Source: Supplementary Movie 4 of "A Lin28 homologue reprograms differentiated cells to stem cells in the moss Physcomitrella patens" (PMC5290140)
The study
The authors excise leaves from moss gametophores (leafy shoots), culture them without added hormones, and test whether PpCSP1 has a role when differentiated leaf cells change into stem cells.

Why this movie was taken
To follow promoter activity and protein level together in single cells of one excised leaf. The line is PpCSP1pro:LUC nPpCSP1-Citrine-3'-UTR #2. Left panel: bright field (BF). Middle: luciferase bioluminescence (LUC), driven by a 1.8 kb PpCSP1 promoter, reporting promoter activity. Right: fluorescence of PpCSP1 fused to Citrine at its own locus with the native 3'-UTR, reporting the protein (label spelled "PpCSP1-Citine"). LUC and Citrine are in pseudo-colour; no calibration bar is seen in the frames shown. The cut is at the bottom of the leaf. Images were taken every 2 h; the printed clock runs from 0 h to 60 h after cutting (31 frames). Scale bar 50 µm.

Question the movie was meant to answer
Do PpCSP1 promoter activity and PpCSP1-Citrine protein change in the leaf after cutting, in which cells and when, and how do the two signals compare?

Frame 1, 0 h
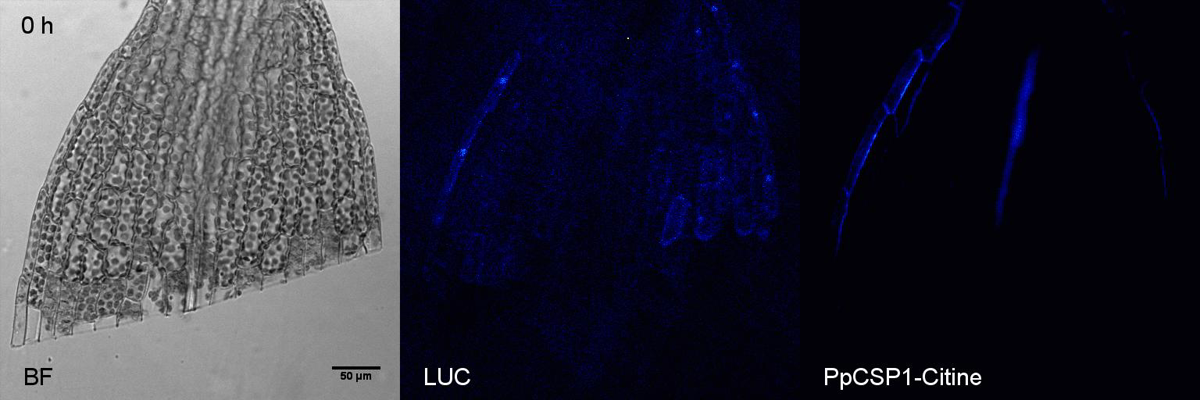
The moss leaf is a sheet of mostly one cell layer around a thicker midrib, and its differentiated lamina cells, packed with chloroplasts, would normally not divide again. Cutting can change their fate: in earlier work on Physcomitrella, some of the intact cells facing the wound re-enter the cell cycle and become chloronema apical stem cells without added hormone, while their neighbours do not (PMC6511839). This line separates two steps in PpCSP1 expression: LUC reports activity of the 1.8 kb promoter, while PpCSP1-Citrine, made from its own locus with its native 3'-UTR, reports how much protein accumulates.

At 0 h the leaf is freshly wounded but not yet reprogrammed. Along the cut, severed cells are open, emptied or filled with disordered contents, while the cells behind them keep discrete chloroplasts and show no outgrowth. The promoter is at most weakly active: LUC is faint, mainly in an elongated margin cell and in several cells near the cut on one side, where it follows the cell periphery, as expected for thin cytoplasm around a large vacuole. Lamina cells, including those near the cut, show no evident PpCSP1-Citrine. The signal along the leaf margins and midrib is probably largely wall autofluorescence, so it is weak evidence for protein there.

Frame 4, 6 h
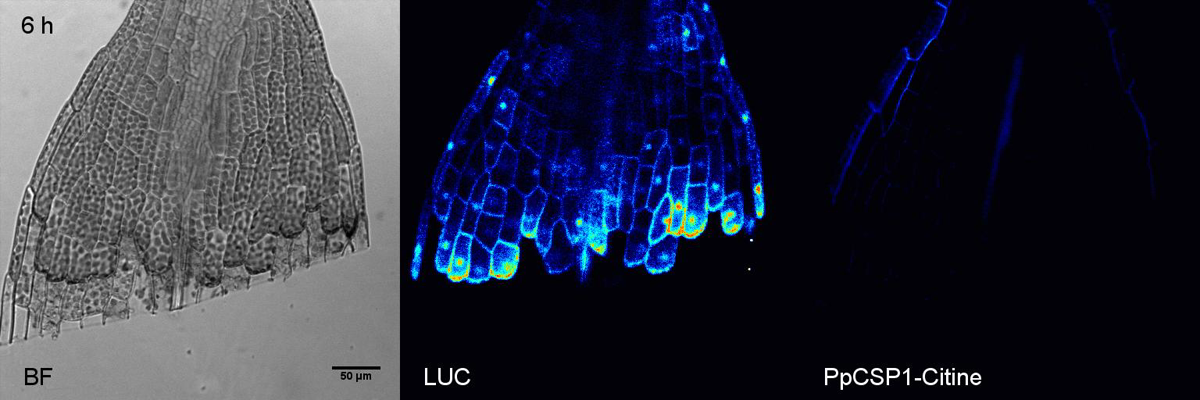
The leaf's response to wounding now shows as promoter activation, strongest in the cells that will be candidates for reprogramming. LUC is already up by 2 h in margin cells and cells near the cut, then climbs steeply by 6 h. It is highest in many, but not all, of the intact cells bordering the cut and weaker in cells farther back; one intact edge cell beside the midrib stays almost dark. Severed cells stay dark, since they cannot make or fuel luciferase. Luciferin uptake through the wound may contribute to the rise.

LUC outlines the peripheral cytoplasm and a central spot, probably the nucleus with its surrounding cytoplasm. In several edge cells it is strongest at the cut-facing end, perhaps where cytoplasm is gathering. These ends bulge where the neighbours' turgor is gone, but no filament has emerged. Chloroplasts, partly lined up along the side walls at 0 h, pack across the cell faces by 2 h, probably a response to dimmer light rather than a step of reprogramming, since cells far from the cut do it too.

PpCSP1-Citrine does not rise to match: margin and midrib signals brighten briefly at 2 h and fall back, supporting autofluorescence, and lamina cells show at most trace outlines. Protein therefore lags the promoter, perhaps through slow accumulation, Citrine maturation or 3'-UTR-mediated restraint.

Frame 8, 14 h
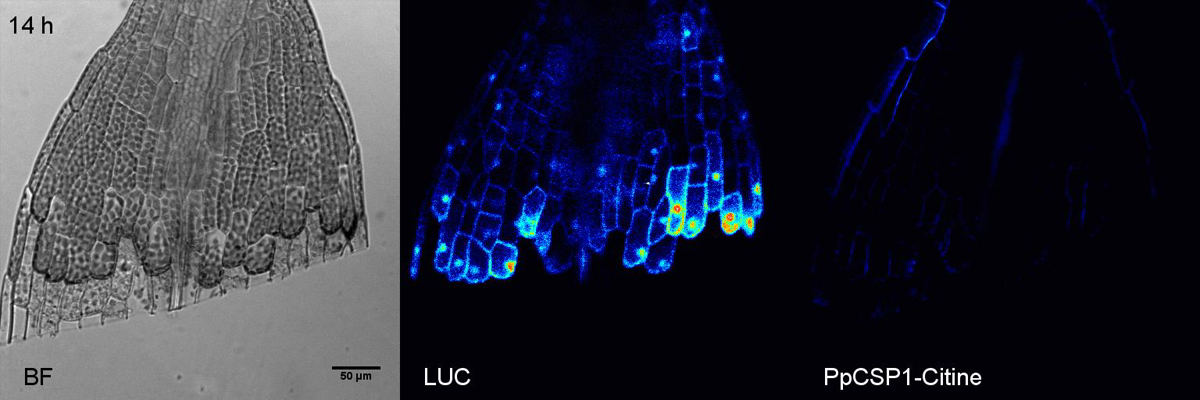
The wound response passes from broad promoter activation to a more selective pattern. LUC peaks between about 8 and 12 h in most cut-edge cells, earlier on one side of the leaf than the other, then drops by 14 h across much of the leaf, including cells farther back. A cut-edge cell beside the midrib peaks near 8 h and then fades, a neighbour on the same side keeps rising slowly, and a few edge cells elsewhere remain strong, with LUC concentrated around the probable nucleus and toward the wound. Another intact edge cell beside the midrib stays almost dark throughout. Luciferase activity lasts from about 2 h to 2 days in cultured mammalian cells, depending on luciferin supply (PMC5117186), so the decline probably reflects reduced promoter activity but its timing is only approximate. Falling luciferin or ATP could contribute to the shared drop, but not easily to the differences between neighbours.

PpCSP1-Citrine shows the first faint outlines near the cut from about 10 h, some in strongly LUC-positive cells. This may be the first protein accumulation, well behind the promoter, though similar signal over severed cells suggests some autofluorescence. No filament or clear new division wall is visible, so promoter activation precedes visible reprogramming.

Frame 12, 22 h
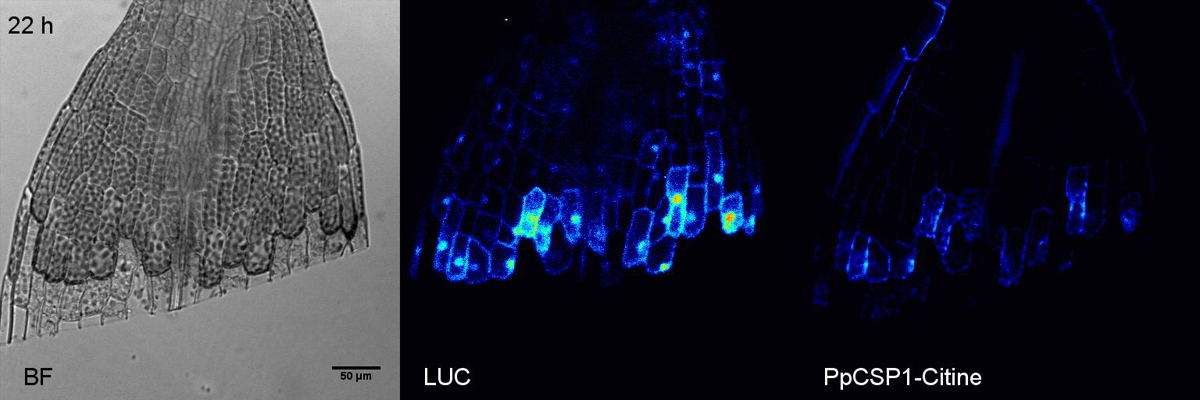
PpCSP1 protein now accumulates clearly, and mainly in intact cells facing the wound. PpCSP1-Citrine rises from about 16-18 h and is strongest by 22 h along the cell peripheries, with brighter patches that probably mark thicker cytoplasm. Margin signal is no higher than at 14 h and the midrib only slightly brighter, so focus or autofluorescence cannot explain the cell-specific rise at the edge.

The promoter narrows to the same zone. LUC keeps fading in cells farther back, yet persists in several edge cells and strengthens in cells beside the midrib, one with a bright probable nuclear region. This rise alongside decline elsewhere argues against luciferin loss as the main cause.

Protein therefore usually follows promoter activity by many hours, but not in proportion. The LUC-bright edge cell near one margin has only modest Citrine, and a small LUC-positive cell next to it has none detectable. Conversely, the edge cell beside the midrib that stayed almost dark for LUC gains Citrine outlines by 18-20 h, when its LUC is still barely above background. Cell-to-cell differences in mRNA stability, translation or protein turnover could explain this, as could poor luciferin supply or promoter elements missing from the 1.8 kb fragment. No filament has emerged, so protein accumulation precedes visible outgrowth.

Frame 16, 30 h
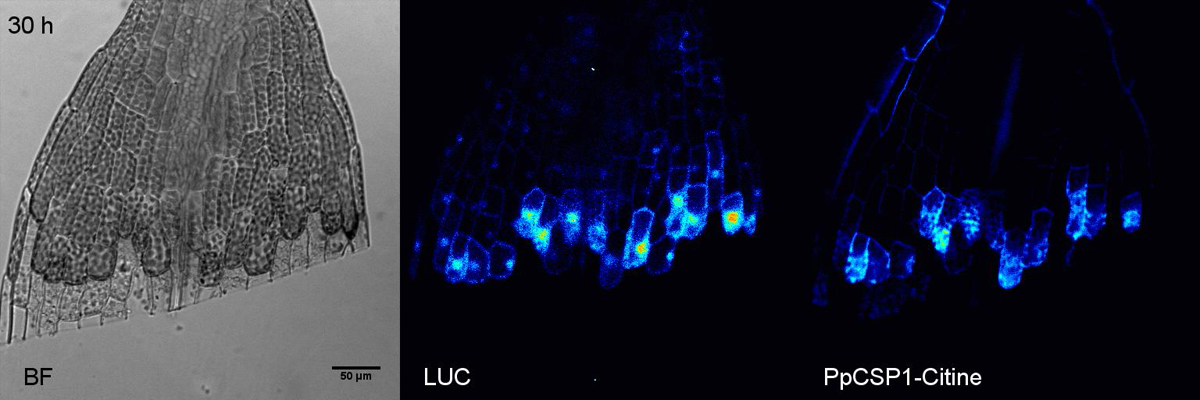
The edge cells are now building up PpCSP1 quickly and becoming polarised toward the wound. PpCSP1-Citrine rises from 24 to 30 h in most intact cut-edge cells, while cells behind them stay nearly dark and the margin and midrib signals barely change, so a general gain in brightness is unlikely. Thin outlines become a mesh filling the wound-facing end, with dark gaps probably left by chloroplasts and vacuole. This fits cytoplasm gathering where a tip would later grow, although higher protein concentration there could add to it.

The promoter stays active in the edge zone but fades farther back. LUC strengthens in one cell beside the midrib, while its neighbour, with a rounded wound-facing end, is among the strongest for Citrine despite weak LUC. That neighbour was almost dark for LUC until about 22 h, so stable protein left from an earlier burst is an unlikely explanation; stronger post-transcriptional support, or LUC that under-reports the locus in this cell, could explain the mismatch. The sharp bright-dim boundary inside some cells could be cytoplasmic polarity or an early division, but no new wall or filament is clear.

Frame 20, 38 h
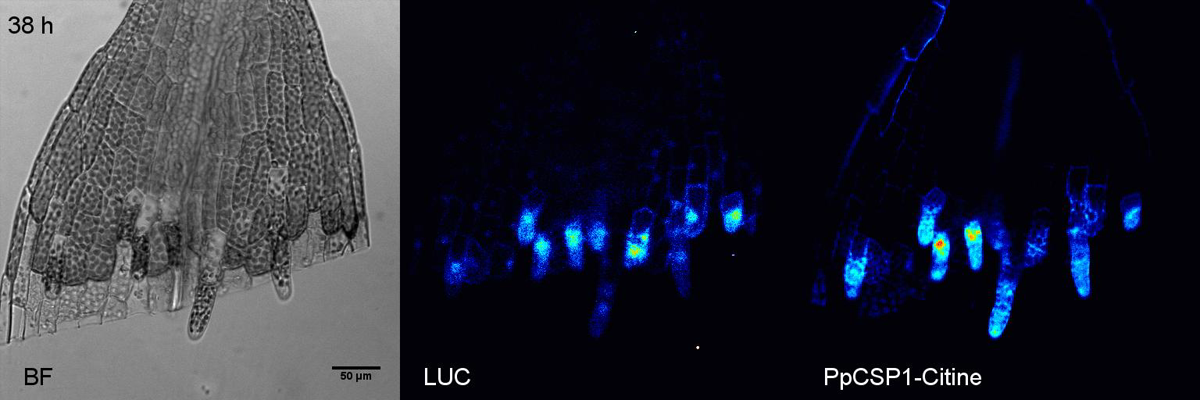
The wound-edge cells now become tip-growing cells, the visible sign that they have taken on a chloronema apical cell fate. From 32 h the rounded cell beside the midrib, the one with little LUC until about 22 h, pushes out a narrow, dome-ended filament, which advances roughly 50 µm by 38 h. A cell on one side of the leaf follows closely, with shorter outgrowths nearby. Chloroplasts shift toward the growing ends, leaving paler regions behind.

PpCSP1-Citrine fills these outgrowths, and some now have a sharp boundary with a dimmer basal part. In one cell an intense transverse disc at 34 h gives way to such a boundary; Citrine there roughly doubles for one time point while LUC barely rises. The midrib-side filament shows a compact focus at 36 h. These are probably mitosis or cytokinesis, with PpCSP1 gathered around the division plane, but 2 h sampling cannot resolve the stages.

The LUC-bright neighbour of the longest filament also forms a Citrine bar at 36 h, but here LUC flares too, both signals rising about 1.6-fold in its wound-facing half and falling back by 38 h, when an oblique boundary remains. A joint, brief rise fits cytoplasm crowding around a division, or a focus change, better than gene activation. LUC is almost lost farther back but persists at the edge. The longest filament still combines weak LUC with strong Citrine, so promoter activity does not predict protein level.

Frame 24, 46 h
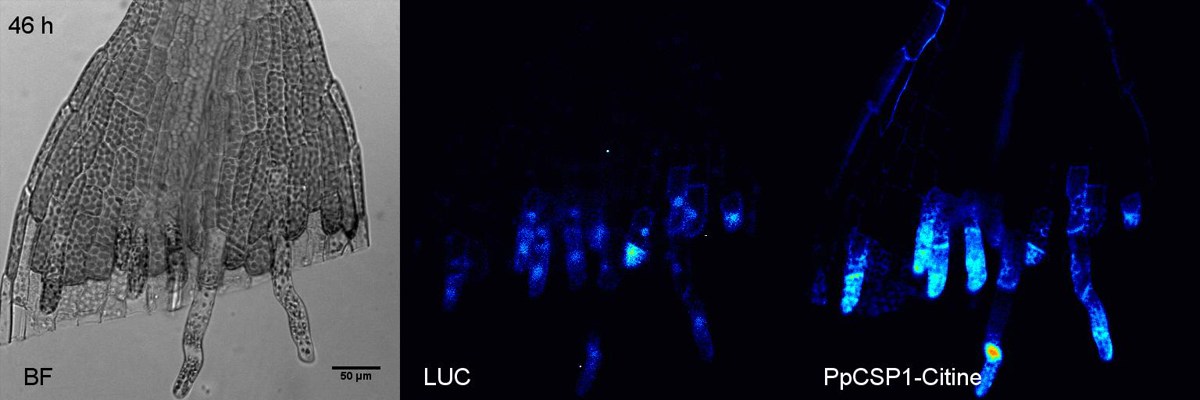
The new apical cells are now behaving as stem cells: they keep growing at the tip and divide repeatedly, leaving subapical cells behind. The two longest filaments each extend roughly 60-70 µm in 8 h. In the one toward the leaf margin, PpCSP1-Citrine concentrates behind the tip at 42 h, then an oblique boundary, probably a new cell wall, appears there by 44 h. A boundary already lay at this filament's base, so this is probably its second division. The filament beside the midrib shows a similar compact focus at 46 h. Shorter edge cells repeat the sequence, supporting the earlier reading that PpCSP1 gathers around dividing nuclei or the phragmoplast, although dense cytoplasm there may contribute.

Citrine stays high in apical daughters and fades in subapical ones, perhaps through turnover and vacuole expansion. LUC declines in most edge cells, resolving into probable daughter nuclei, while Citrine persists. The LUC-bright cell near the midrib keeps its signal mainly in its wound-facing daughter, which has divided off without forming a filament.

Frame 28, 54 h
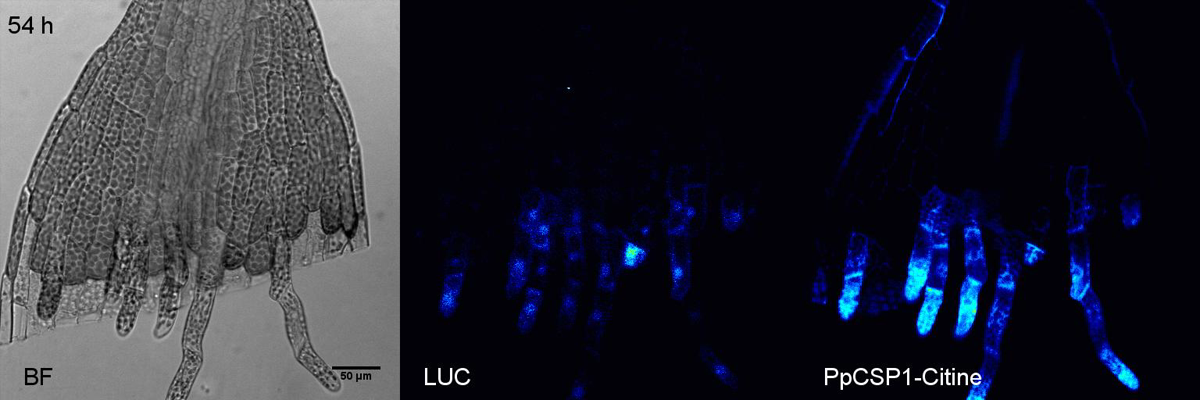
The later-starting edge cells now follow the same stem-cell programme: they become filaments and cut off subapical cells while their tips advance. Two beside the midrib lengthen by roughly 40-50 µm. In one, PpCSP1-Citrine withdraws toward the wound-facing half by 48 h, condenses into an intense transverse band at 50 h, then leaves a sharp septum-like boundary by 52 h. Its basal part darkens during the band and regains a faint mesh afterward, total Citrine changes little and LUC does not surge, so redistribution to the division zone is more likely than a burst of synthesis. Its neighbour gains a boundary between 50 and 52 h, and the focus in the long midrib filament has resolved by 48 h.

The margin-side filament slows to about 40 µm in 8 h but divides again: a sharp Citrine boundary appears between 48 and 50 h, and a new oblique wall is visible there by 52-54 h. Its successive boundaries are now roughly 6-8 h apart. Citrine remains high in apical daughters and low in most subapical ones.

The exception is the first subapical cell cut off from this filament. From about 50 h both Citrine and LUC rise in its distal part, LUC roughly doubling in the whole cell while it falls in most others, so the promoter is probably being switched up again and not just carried along by a moving nucleus. By 54 h the corner beside its septum forms a slight shoulder, perhaps the start of a side branch. The LUC-brightest cell still forms no filament.

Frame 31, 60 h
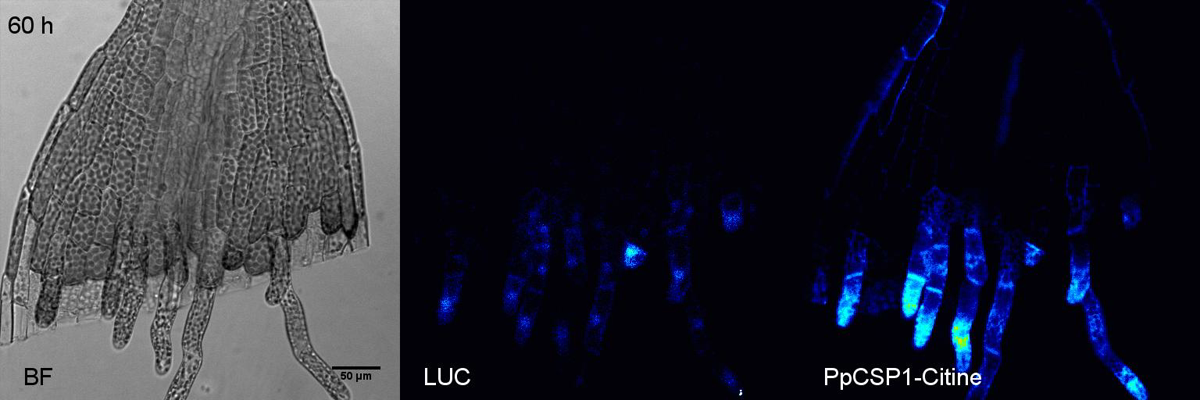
The stem-cell programme continues into branching and further divisions. In the margin-side filament, the first subapical cell now clearly bulges sideways beside its septum, unmistakably by 56 h and further by 60 h. PpCSP1-Citrine fills the rounded end, and LUC, which rose together with it from about 50 h, stays up in this cell as a bright spot, probably the nucleus, lying just behind the bulge. This supports the earlier suggestion of side-branch initiation: a subapical cell is probably regaining tip growth, with renewed promoter activity as well as protein.

In one shorter filament on the other side of the midrib, Citrine forms a compact focus behind the tip at 56 h, narrows to the apical side of a sharp boundary at 58 h and leaves a bright septum by 60 h, probably another division. A nearby filament extends by roughly 40 µm while Citrine gathers in an intense zone behind its tip and its base dims, probably before division, though no new wall is visible there.

LUC persists unevenly at the edge. The LUC-brightest cell still has no filament, and the cell nearer the margin, whose LUC had nearly faded by 54 h, brightens a little again from 56 h while its Citrine keeps falling. Thus promoter activation usually precedes protein accumulation, but high protein in apical cells probably also depends on post-transcriptional control.

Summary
Cutting turns some of the differentiated moss leaf cells bordering the wound into chloronema-like apical stem cells, which grow at the tip and divide again. PpCSP1 expression usually follows this in steps. The promoter, weak at 0 h, is active across much of the cut leaf by 2-6 h and peaks at about 8-12 h in many intact edge cells. LUC fades farther back from about 14 h but persists at the edge. PpCSP1-Citrine, near background until faint outlines at 10-14 h, clearly accumulates in edge cells at 16-22 h and gathers at their wound-facing ends by 30 h. The first filament emerges from about 32 h, after the protein rise. From about 34 h, probable divisions separate Citrine-rich apical cells from dimmer subapical cells. About six edge cells form filaments, starting at different times, and from 54-56 h one subapical cell bulges as a probable side branch. Other edge cells, several with strong early LUC and some with Citrine, never grow out; reprogramming cells are known to inhibit their neighbours (PMC5432521), which may contribute. Severed cells and cells farther back show no outgrowth.

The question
Yes, both signals change, but differently. The promoter responds within 2-6 h in many leaf cells, then narrows to the wound edge (14, 30 h). Protein rises roughly half a day later, almost only in intact edge cells, and stays high in growing apical cells while LUC generally declines (30, 46, 60 h). Levels do not match cell by cell: long filaments combine weak LUC with strong Citrine, and some LUC-bright cells show little Citrine. The movie answers timing and location clearly, but the quantitative comparison only partly: this is one leaf, pseudo-coloured without calibration, with different reporter turnover. It does not test whether PpCSP1 is required or what its 3'-UTR does. The paper's companion movie of a line with the nos terminator (nosT) instead of the native 3'-UTR shows Citrine in many cells far from the cut by about 20 h, consistent with restraint by the native 3'-UTR.

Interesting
The cell that makes the first filament was almost dark for LUC until about 22 h, yet had Citrine outlines by 18-20 h. Strong early promoter activity may not be needed for reprogramming, or the 1.8 kb fragment or luciferin supply under-reports this cell. The observation is firm but comes from one cell. Measure the endogenous mRNA in single edge cells and compare with their fate.

Citrine repeatedly condenses into a focus or band before a septum-like boundary appears (34, 46, 50 h), usually with only a small LUC change. The authors' companion movie, described as enrichment during cytokinesis, shows similar foci brightest for only about 20-40 min. One cell flares in both signals at 36 h, so crowded cytoplasm contributes at least there. Image every few minutes with microtubule, nuclear and free-fluorophore markers.

The LUC-brightest cell beside the midrib divides but forms no filament by 60 h, and its Citrine is modest. Division and tip growth may be separable, or sufficient PpCSP1 may be needed for outgrowth. This is tentative, from one cell. Induce PpCSP1 in individual edge cells.

Citrine and LUC dim in a subapical cell, then both roughly double from about 50 h before it bulges (54-56 h). Promoter re-activation may mark a regained stem-cell state. Confidence is moderate for the order, low for cause. Follow many branches with a cytoplasmic reference, and score branching in mutants.

